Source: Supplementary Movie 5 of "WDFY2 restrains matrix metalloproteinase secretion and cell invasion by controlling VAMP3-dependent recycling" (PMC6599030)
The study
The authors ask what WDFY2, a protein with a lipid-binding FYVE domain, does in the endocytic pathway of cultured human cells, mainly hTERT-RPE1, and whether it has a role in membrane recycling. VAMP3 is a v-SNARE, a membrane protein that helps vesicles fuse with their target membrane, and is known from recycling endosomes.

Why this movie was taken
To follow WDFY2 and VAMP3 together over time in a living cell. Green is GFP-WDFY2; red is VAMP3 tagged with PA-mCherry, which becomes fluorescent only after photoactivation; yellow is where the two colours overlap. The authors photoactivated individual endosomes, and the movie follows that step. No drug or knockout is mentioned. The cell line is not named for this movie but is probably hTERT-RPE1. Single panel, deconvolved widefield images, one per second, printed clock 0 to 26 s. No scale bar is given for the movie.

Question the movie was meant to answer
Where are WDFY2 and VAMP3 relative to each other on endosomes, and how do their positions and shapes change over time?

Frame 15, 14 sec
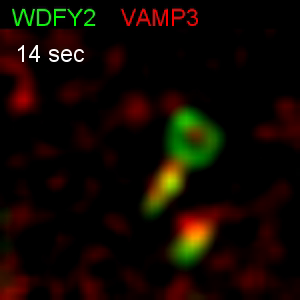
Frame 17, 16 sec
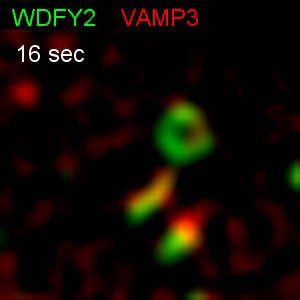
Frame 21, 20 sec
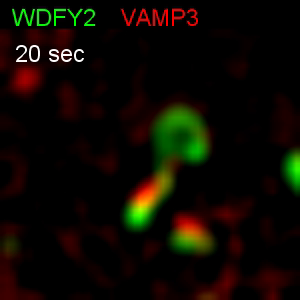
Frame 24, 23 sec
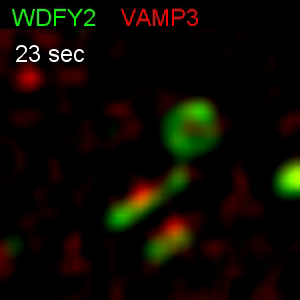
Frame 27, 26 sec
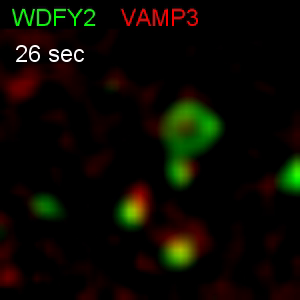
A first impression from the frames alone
The tubule divides at the borders of a WDFY2/VAMP3 pattern that is already present before the break. Seen: at 23 s the tubule has a small WDFY2 bulb at its base, a VAMP3-rich middle and a WDFY2-rich, VAMP3-poor tip, with a slight waist beyond the bulb. One second later there are three rounded pieces in the same order: stub, VAMP3-rich middle piece and VAMP3-poor outer piece. The stub lies where the bulb was. Inference: composition boundaries may predict or set the cut sites, through line tension, a scaffold edge or a machinery recruited there, so one tubule yields carriers of different composition. Two divisions within about 1-2 s also resemble a tension-driven pearling breakup. This is one event, and sequential channel capture could exaggerate the pattern.

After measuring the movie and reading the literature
One endosome tubule breaks into unequal pieces
In the one break-up seen, a thin tube on an endosome split within about a second into a stub and two droplets, the outer one holding little or none of the VAMP3 found in the middle one; whether the protein pattern chose the break points cannot be told from this movie.

What decides the first reader's idea could not be tested: it needs many break-ups, faster simultaneous colours, a membrane dye and fission markers. There is one event here, 1 of 1.

In that event, a tubule on a WDFY2-ringed endosome stretched and within a second became a stub and two droplets. Total WDFY2 stays within about 8%, and the outer droplet fits that total, so it most probably came from the tubule. The two droplets alone hold 107-127k against 133k in the rod before, so the accounting is good only to 5-20%. A very faint link between the droplets remains at 24 s and is gone at 25 s.

The pieces resemble the parts they replace. The stub has the colour ratio of the earlier bulb, the middle droplet keeps VAMP3, and the outer one has at most a trace, barely above background at 24 s and within it later. Red is displaced towards the tubule base in most compact objects, including a separate vesicle, which exaggerates the VAMP3-poor tip; shifting red weakens the contrast but does not remove it.

Does the break follow the pattern? The evidence is split. WDFY2 mass puts the outer cut at 88-92 px. The half-fall of the red fraction is at 86-89 px for every alignment tried, which favours the idea. The crossover is at 77-85 px and the steepest fall anywhere from 83 to 107 px, which does not. All lie within the blur, and no waist is seen there. The inner cut matches a waist where the colour ratio is nearly flat, though its steepest raw rise is close by. The WDFY2-rich base is one frame old, so 'already present' holds only for the tip. Preserved order says little: 68-100% of arbitrary cuts would give a VAMP3-poorer outer piece.

The simplest reading is that an unevenly composed, stretched tubule broke twice and each piece inherited its local content. Pulling, neck machinery or ER contact may have made the cuts; that is inference. Elsewhere a coronin-actin domain at the bud neck defines the fission position, and friction breaks pulled, partly scaffolded tubes.

The paper shows this event in Fig. 4d, marks the middle droplet and crops the outer one. Supplementary Fig. 4 shows a carrier of the opposite kind, VAMP3-positive with little WDFY2. Supplementary Fig. 6 shows no clear three-way break. What is left as new is one example of two unlike carriers from one tubule.

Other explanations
The first three are alternative causes and can overlap.
(1) Composition border sets the cut: about 15%. For: half-fall 86-89 px against cut 88-92 px; raw steepest rise at the inner waist. Against: other definitions give 77-107 px; base pattern is one frame old; no outer waist; 1 of 1 event.
(2) Tension-driven beading regardless of composition: about 35%. For: elongation and rounded pieces. Against: no regular beading beforehand; tube width unresolved.
(3) Neck or ER-contact fission plus a second cut: about 45%. For: the paper places CORONIN1B, WASH and FAM21 at tubule bases. Against: no marker here.
(4) Colour misregistration or sequential capture as sole cause of the pattern: about 10%; it contributes, but the isolated outer droplet stays red-poor beside a red middle droplet.
(5) Outer piece is an unrelated vesicle: about 5%; green total opposes it.
(6) Faint or unlabelled thread still joining the pieces: possible at 24 s, not excluded by any membrane dye; 0 green by 25 s.

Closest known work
Nearest, PMC9274145 (opened, passages): actin, ARP2/3 and coronin 1C form a domain at the endosome bud neck; fission occurs distal to it and leaves it on the vacuole, while FAM21 leaves with the bud. Same: a bud pattern predicts where fission occurs. Differs: many events, known machinery, one cut. Left as new here: one example of one tubule giving two carriers of unlike VAMP3 content.
PMC5576516 (opened, passages): friction breaks pulled, partly BAR-scaffolded tubes; line tension at domain edges is cited and estimated too slow there. Differs: mainly in vitro and endocytic tubes.
PMC5412567 (abstract only): spastin/IST1 at ER contacts drives endosomal tubule fission.
PMC3091875 (abstract only): fission of tubular endosomes.
PMC6281616 (abstract only): EHD1 bulges and cuts model tubes.
PMC12778047 (abstract only): friction-driven scission.
Eight searches found no match for the two-carrier event; that is limited evidence of absence.

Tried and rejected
Ring-based colour registration gave scattered shifts, so offset comes from compact objects and is approximate. My first reading, that the outer cut is clearly inside the WDFY2 tip and off the border, was weakened by the alignment sweep: half-fall agrees with the cut. Order of pieces as proof of border-cutting: rejected. Unrelated vesicle: disfavoured. Saturation: small after 17 s, 0-86 pixels per channel, none in the last two frames. Red sum falls from 1.63M to 0.59M, background included, so bleaching adds to late red-poor readings. No clear repeat in Movies 1, 7, 9, 11.

